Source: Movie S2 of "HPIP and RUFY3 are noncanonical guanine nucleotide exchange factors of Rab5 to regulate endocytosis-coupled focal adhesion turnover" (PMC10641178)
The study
The authors work with MDA-MB-231 human breast cancer cells and ask how three proteins, HPIP, RUFY3 and the early endosomal GTPase Rab5, relate to focal adhesions, integrin trafficking and cell migration.

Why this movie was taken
It is one of five live-cell movies (S1–S5) of focal adhesions in cells given control siRNA or siRNA against HPIP, RUFY3, Rab5 or all three together. The file has no caption naming its condition; from the figure order it is probably the HPIP siRNA, but this is unsure. Cells were seeded on fibronectin and express red fluorescent paxillin, a focal adhesion marker (called DsRed-Paxillin in the methods and mCherry-Paxillin in the text). Single panel, fluorescence microscopy about 48 h after transfection. The printed clock runs from 00:00:00 to 01:28:30, read as h:min:s, with about 60 distinct frames, so about 90 s apart (the methods say 1 h of imaging). No scale bar is visible in the frames shown.

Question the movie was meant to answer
How do the paxillin-labelled focal adhesions behave over time in a cell under this siRNA condition?

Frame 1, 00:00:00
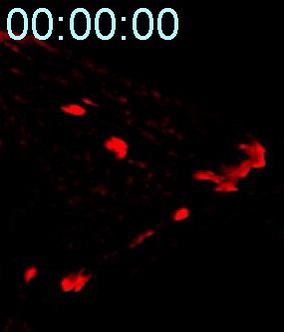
This MDA-MB-231 cell grips fibronectin through focal adhesions, where clustered integrins are linked to actin by proteins such as talin, vinculin and paxillin. In migrating cells generally, small adhesions form beneath the protruding front. Some grow and lengthen as myosin pulls on their actin bundles, and they must later disassemble, partly by integrin endocytosis into Rab5-positive early endosomes, so that the cell can move on and reuse its receptors. The experiment asks whether that turnover changes under the siRNA, probably against HPIP; paxillin entering or leaving each site is the readout.

At this moment the cell has a few large, paxillin-rich adhesions and many small, faint ones. The largest form a branched cluster at the apex of a tapering part of the cell, and others sit along its lower margin and further inside. Many of the faint ones are short streaks slanting toward the apex, as expected if actin bundles converge there and pull on them. The bulky plaques look mature, having probably grown or merged under tension. One frame cannot say whether they are unusually stable, still growing or about to dissolve, nor whether the apex is an advancing front or a retracting tail. The cell's outline is unlabelled, so its edge is only inferred from the adhesions.

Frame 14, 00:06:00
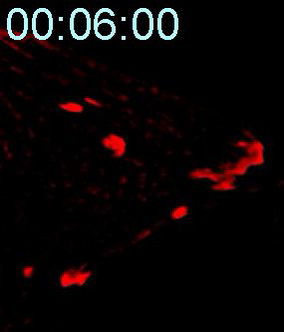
The cell is remodelling its smaller adhesions while keeping its largest ones, so over six minutes turnover is uneven rather than stopped. On the lower margin, the thin adhesion loses paxillin progressively, first from the end farther from the apex, leaving a shorter, dimmer remnant. The small compact adhesion farther back along that margin also shrinks, mainly late in the interval. Both are probably disassembling as tension or integrin-actin linkage falls; integrin uptake could contribute, but paxillin alone cannot show it.

Elsewhere the cell adds paxillin: the slender adhesion beside the upper inner plaque brightens and lengthens, and the neighbouring two-lobed marginal plaque partly fills in its cleft. Simultaneous gain and loss argue against bleaching as the main cause.

The apical cluster and inner plaques persist with little change in shape. Their small common shift suggests drift of the field, not sliding or migration. Six minutes is too short to call them abnormally stable, and their saturated signal could hide internal exchange.

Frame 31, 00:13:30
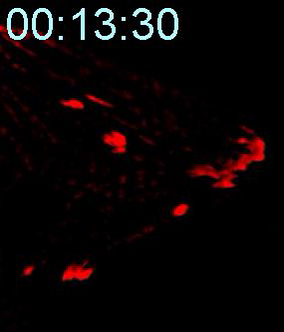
The cell is still building and dismantling neighbouring adhesions at once. Its slender adhesion beside the upper inner plaque lengthens steadily by about half, mostly at its apex-facing end, while staying narrow. Such growth along one axis suggests that paxillin and its partners are being added along a tensioned actin bundle, although actin is unlabelled. Faint streaks nearby and farther from the apex also become more line-like, so organization along bundles may be spreading.

The thin lower-margin adhesion keeps losing paxillin and breaks into faint segments, and the small one behind it narrows. This continued loss strengthens the case for slow disassembly, but does not identify its mechanism.

The large plaques remain anchored, yet are not static: the rounded inner plaque fills out beside its notch and keeps a small basal ledge, while the adjacent elongated plaque thins slightly. The apical cluster keeps its overall form, with only slight thinning between its lobes. Persistence to 13.5 minutes therefore coexists with local remodelling; without the control, it cannot be attributed to the siRNA.

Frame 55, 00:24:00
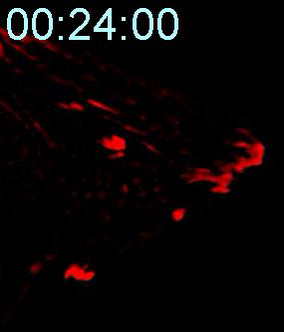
The cell is now strengthening a chain of thin adhesions while its older plaques erode piecemeal. Beyond the slender adhesion, which lengthens a little more, two faint streaks gain paxillin and sharpen into lines running toward the apex, and streaks farther back along the upper side also brighten. Shared orientation suggests that tensioned actin bundles guide this maturation, though actin is unlabelled.

The elongated inner plaque loses about half its paxillin signal and nearly splits in two, while the rounded plaque's basal ledge separates from it. The oval lower adhesion shrinks, and the thin one behind it almost disappears. Farther back, the small marginal adhesion stays visible in every frame but slides inward and toward the apex, mostly between 15 and 18 minutes, as it loses more than half its paxillin. Its continuity favours one adhesion slipping, probably as its anchorage weakens, over loss and replacement. A faint spot ahead of it and a thin streak behind it appear as it moves, suggesting that this stretch of margin is being reorganized along a line.

The apical cluster persists, but its inner side frays into thin prongs that extend inward, consistent with inward pull. Large adhesions are thus long-lived but not frozen; whether their disassembly is slowed needs the control.

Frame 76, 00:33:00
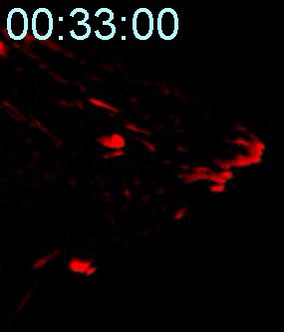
The cell is now dismantling some of its compact plaques while drawing others out into lines. The oval lower adhesion was already shrinking; it keeps about half its starting paxillin signal at 27 minutes and about a fifth at 30, then persists as a thin slanting streak. The elongated inner plaque breaks into faint fragments, so even substantial adhesions can largely dissolve within minutes here.

On the lower margin, the two-lobed plaque loses its outer, rear-facing hook and compacts inward. Behind it, the adhesion that had slid regains paxillin and joins the faint spot ahead, forming one line that points inward and toward the apex; its earlier weakening has given way to reinforcement. The rounded plaque's detached ledge also elongates, and the upper chain persists. Such alignment is probably shaped by actomyosin tension. Far back on the upper side, a compact plaque brightens sharply where the cell leaves the view; it may be assembling there or sliding in from beyond.

The apical cluster holds its outer position, but the bridge between its lobes thins until they nearly separate, each with inward prongs. Mixed fates in one cell suggest that local tension or adhesion composition helps decide which sites survive; paxillin alone cannot reveal integrin uptake.

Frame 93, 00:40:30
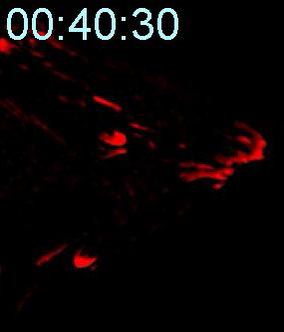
The cell is completing some disassembly it had already begun and now loses part of the chain it was recently strengthening. The remnant of the oval lower adhesion keeps its signal until 36 minutes, then fades within about four minutes and is almost gone by 40.5, without visible replacement. Its final loss is therefore abrupt, as if a last linkage gave way, though the cause is unseen. In the upper chain, the streak nearest the rounded plaque breaks into dots and its neighbour thins, so reinforcement there was transient. The slender adhesion lengthens little but gains roughly a third more paxillin signal, so it is still being reinforced.

Other sites keep reorganizing: the line on the lower margin brightens and extends a little inward, while the plaque ahead of it almost loses its remaining outer lobe and forms inward points. The apical cluster holds its outer position as its basal knob shrinks and its lower lobe separates into clearer parallel prongs. Inward actomyosin pull could shape both, probably with selective loss of material between loaded bundles. Paxillin turnover therefore continues, but the apex shows no net advance or retraction beyond the common drift.

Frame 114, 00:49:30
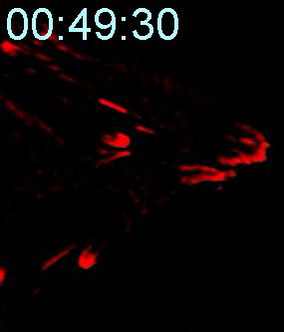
The cell is now trimming its adhesions to the parts aligned with inferred actin pull, while the sites least connected to that pattern disappear. Beneath the rounded inner plaque, the ledge that separated earlier keeps growing at its inward end and gains a short second prong, so it now forks away from the plaque. On the lower margin, the compact plaque loses its remaining outer point and rounds up around inward spikes, while the line behind it stays long and narrow.

Disassembly finishes elsewhere: the faint rearmost marginal streak shortens abruptly after 42 minutes and shrinks to a speck, the dots left from the upper chain vanish, and the apical cluster's basal knob almost disappears. One chain streak survives and sharpens again by the end, so its earlier thinning was not committed loss. A bright plaque also comes into view at the rear of the lower margin from 42 minutes; drift helps bring it in, so it need not be newly assembled.

The apical lobes persist, the lower one as two clearer prongs. With the slender adhesion nearly constant, long-lived anchorage coexists with clearance of weaker sites, probably because tension stabilizes loaded adhesions; a specific trafficking defect cannot be inferred.

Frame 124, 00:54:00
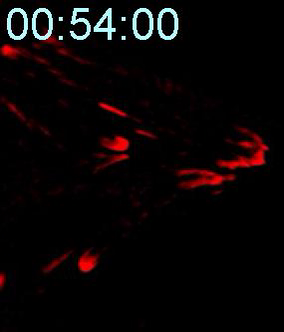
The cell is in a quieter phase: its strongest adhesions hold while paxillin is redistributed along fainter ones. The clearest change is in the long, faint streak behind the rounded inner plaque. Its apex-facing end fades progressively and a gap opens along it, while the segment farther from the apex stays and becomes slightly better defined. Loss at one end with persistence at the other suggests local disassembly, perhaps where a single actin bundle no longer loads the whole length, rather than wholesale release.

On the lower margin, the narrow line dims and shortens slightly at its inward end, so its earlier reinforcement is no longer continuing. The surviving chain streak lengthens a little but thins, and a speck beneath the apical cluster stretches into a short, faint dash.

The rounded plaque, its forked ledge, the compact marginal plaque and the apical lobes largely keep their form beyond the common drift. Their stability suggests sustained anchorage, though internal paxillin exchange remains unseen.

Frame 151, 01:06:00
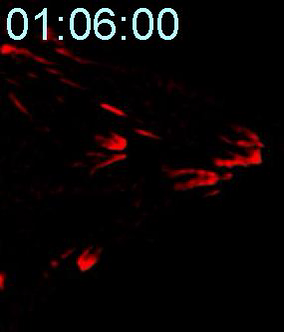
The cell dismantles the narrow lower-margin adhesion while drawing its surviving plaques out into prongs. The line becomes beaded within a few minutes, then gaps widen until a speck and a short dash remain. Paxillin leaves in patches, so the earlier reinforcement has reversed; local loss of actin linkage or tension is a likely cause, though integrin uptake is also possible.

In the long streak behind the rounded plaque, the detached apex-facing segment fades almost completely, and the remaining segment shortens, sharpens and turns to a slightly steeper slant.

Prongs meanwhile become clearer on the inward sides of the rounded and lower-margin plaques, and the ledge's fork extends slightly. The apical cluster's lower lobe lengthens inward by more than the common drift, while its outer knob becomes more separate. In the upper lobe, the curved outer rim that joins its prongs to the bar below thins, falling to less than half its signal at its weakest point. Such splaying probably reflects actin bundles pulling inward on still-anchored sites. The apex does not advance, and its outer edge if anything draws back slightly: the cell is remodelling its long-lived anchors without releasing them.

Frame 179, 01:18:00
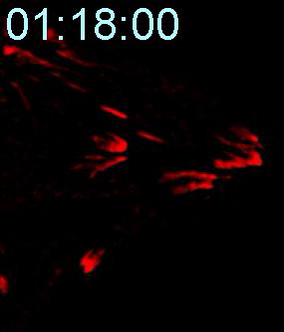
The cell now clears the material bridging its long-lived anchors, so large adhesions become sets of thinner ones. In the apical cluster, the outer end of the lower lobe, which joined its two prongs, loses paxillin and leaves them nearly separate by 78 minutes. The upper lobe opens in the same way: its weakened rim breaks down, so the upper prongs part from the bright bar beneath them. The outer knob shrinks to a faint sliver, and the dash beneath is mostly gone by about 72 minutes. The prongs hold, consistent with separate actin bundles keeping each loaded while material between them disassembles; actin remains unlabelled.

On the lower margin, the last dash of the narrow adhesion disappears and its speck nearly does, so disassembly there is practically complete. The plaque ahead narrows, with more distinct inward spikes. The streak behind the rounded plaque shrinks and steepens further, whereas the surviving chain streak thickens and lengthens toward the apex, showing that paxillin is still being added locally. The brief general dimming at 75 minutes is probably defocus.

The slender adhesion endures, and the apex still makes no clear advance or retraction.

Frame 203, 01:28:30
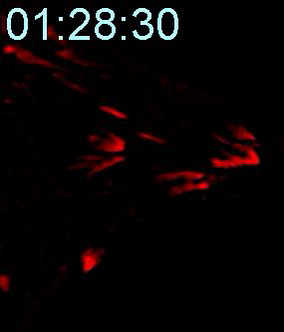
The cell ends the recording still clearing weak adhesions around anchors it has not released. Far behind the rounded plaque, the shrunken remnant of the long streak dims gradually, breaks up by about 87 minutes and leaves only faint specks by 88.5. It had come to slant more steeply than its neighbours as it shrank, so its actin bundle may have been turning away from the main line of pull, but that is a guess.

Separation also continues within large adhesions. The rounded plaque's rearward projection becomes an isolated dot, probably as the paxillin-containing link between them disassembles. In the apical cluster's lower lobe, the upper prong loses its outer end and the remaining sliver fades to specks, while both inner shafts persist; the upper lobe's prongs stay parted from the bar below. The softer final frame makes the blunter spikes on the lower-margin plaque uncertain.

The slender adhesion and apical anchors endure without clear advance. Over 88 minutes, this cell combines local turnover with long-lived anchorage. Showing that the siRNA slows disassembly, or that altered integrin trafficking is responsible, would require matched controls and integrin imaging.

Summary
This breast cancer cell grips fibronectin through adhesions that grow, slide, persist or dissolve as paxillin and its partners join or leave, probably guided by actomyosin. From 0 to 13.5 minutes it keeps its largest plaques while the slender adhesion doubles in length and thin lower-margin sites fade. By 24 minutes an upper chain of streaks gains paxillin, the elongated inner plaque erodes, and a small marginal adhesion has slid inward. By 33 minutes the elongated plaque is in fragments and the oval lower adhesion, shrinking since about 20 minutes, is a streak; it is almost gone by 40.5. The slid adhesion grows into a line that strengthens until about 40 minutes, breaks up by 66 and nearly vanishes by 78.

Meanwhile the long-lived anchors remodel. The rounded plaque sheds a ledge that lengthens and forks by 49.5 minutes, the lower-margin plaque develops inward spikes, and by 78 minutes both apical lobes have opened into separate prongs. At 88.5 minutes the slender adhesion, rounded plaque, lower-margin plaque and apical anchors remain, without advance of the apex.

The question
In this cell, adhesions have mixed fates: several large ones last the full 88.5 minutes while changing shape, and others disassemble within minutes to tens of minutes. The 0, 24 and 88.5 minute frames show the persistence. The 24 and 40.5 minute frames show the oval adhesion's loss, and those at 40.5, 66 and 88.5 show the lower-margin line's loss.

The movie answers the descriptive question for this one cell, but not whether the siRNA slows turnover. Three of its six large starting adhesions (the apical cluster counted once) last to the end. In Movie S1, presumably the control, five of seven do, over 85.5 minutes, so persistence alone does not set this cell apart. Other work reports mean adhesion lifetimes near 55 minutes and a range of about 20 to 90, with sliding even in stationary cells (PMC6639384; PMC3726642 also gives about 55). Saturation hides internal exchange, the conditions are unconfirmed, one cell per movie is too few, and no integrin signal is shown.

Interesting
1. Large plaques divide into parallel prongs (apical lower lobe, 40.5 to 88.5 minutes; upper lobe, 54 to 78). Separate actin bundles may preserve strips while the material between them disassembles. The splitting is clear; the cause is a guess. Bundling may matter more than force, since adhesion growth elsewhere tolerated a 75% fall in tension (PMC3726642). Two-colour actin imaging with graded myosin inhibition would test it.

2. Adhesions move in opposite directions, so drift is not the explanation. The apical lower lobe shifts inward by slightly more than the slender adhesion's final length between 0 and 88.5 minutes, gaining at its inner end and losing at its outer end; the upper lobe shifts about half as far. The slender adhesion instead gains at its apex-facing end and loses at its rear, ending more than half its final length nearer the apex. This could be sliding or treadmilling, perhaps of sites drawn together by contracting bundles. I am confident of the shifts, less of their meaning. Actin and membrane markers, and spots photobleached within adhesions, would help.

3. Faint interior specks roughly halve between 0 and 40.5 minutes, then hold steady while aligned streaks remain. The cell may be consolidating its adhesions. The levelling off argues against steady bleaching, but focus, display cut-off or compression could remove dim spots, so confidence is low. TIRF imaging with focus lock and a second adhesion marker would test this.

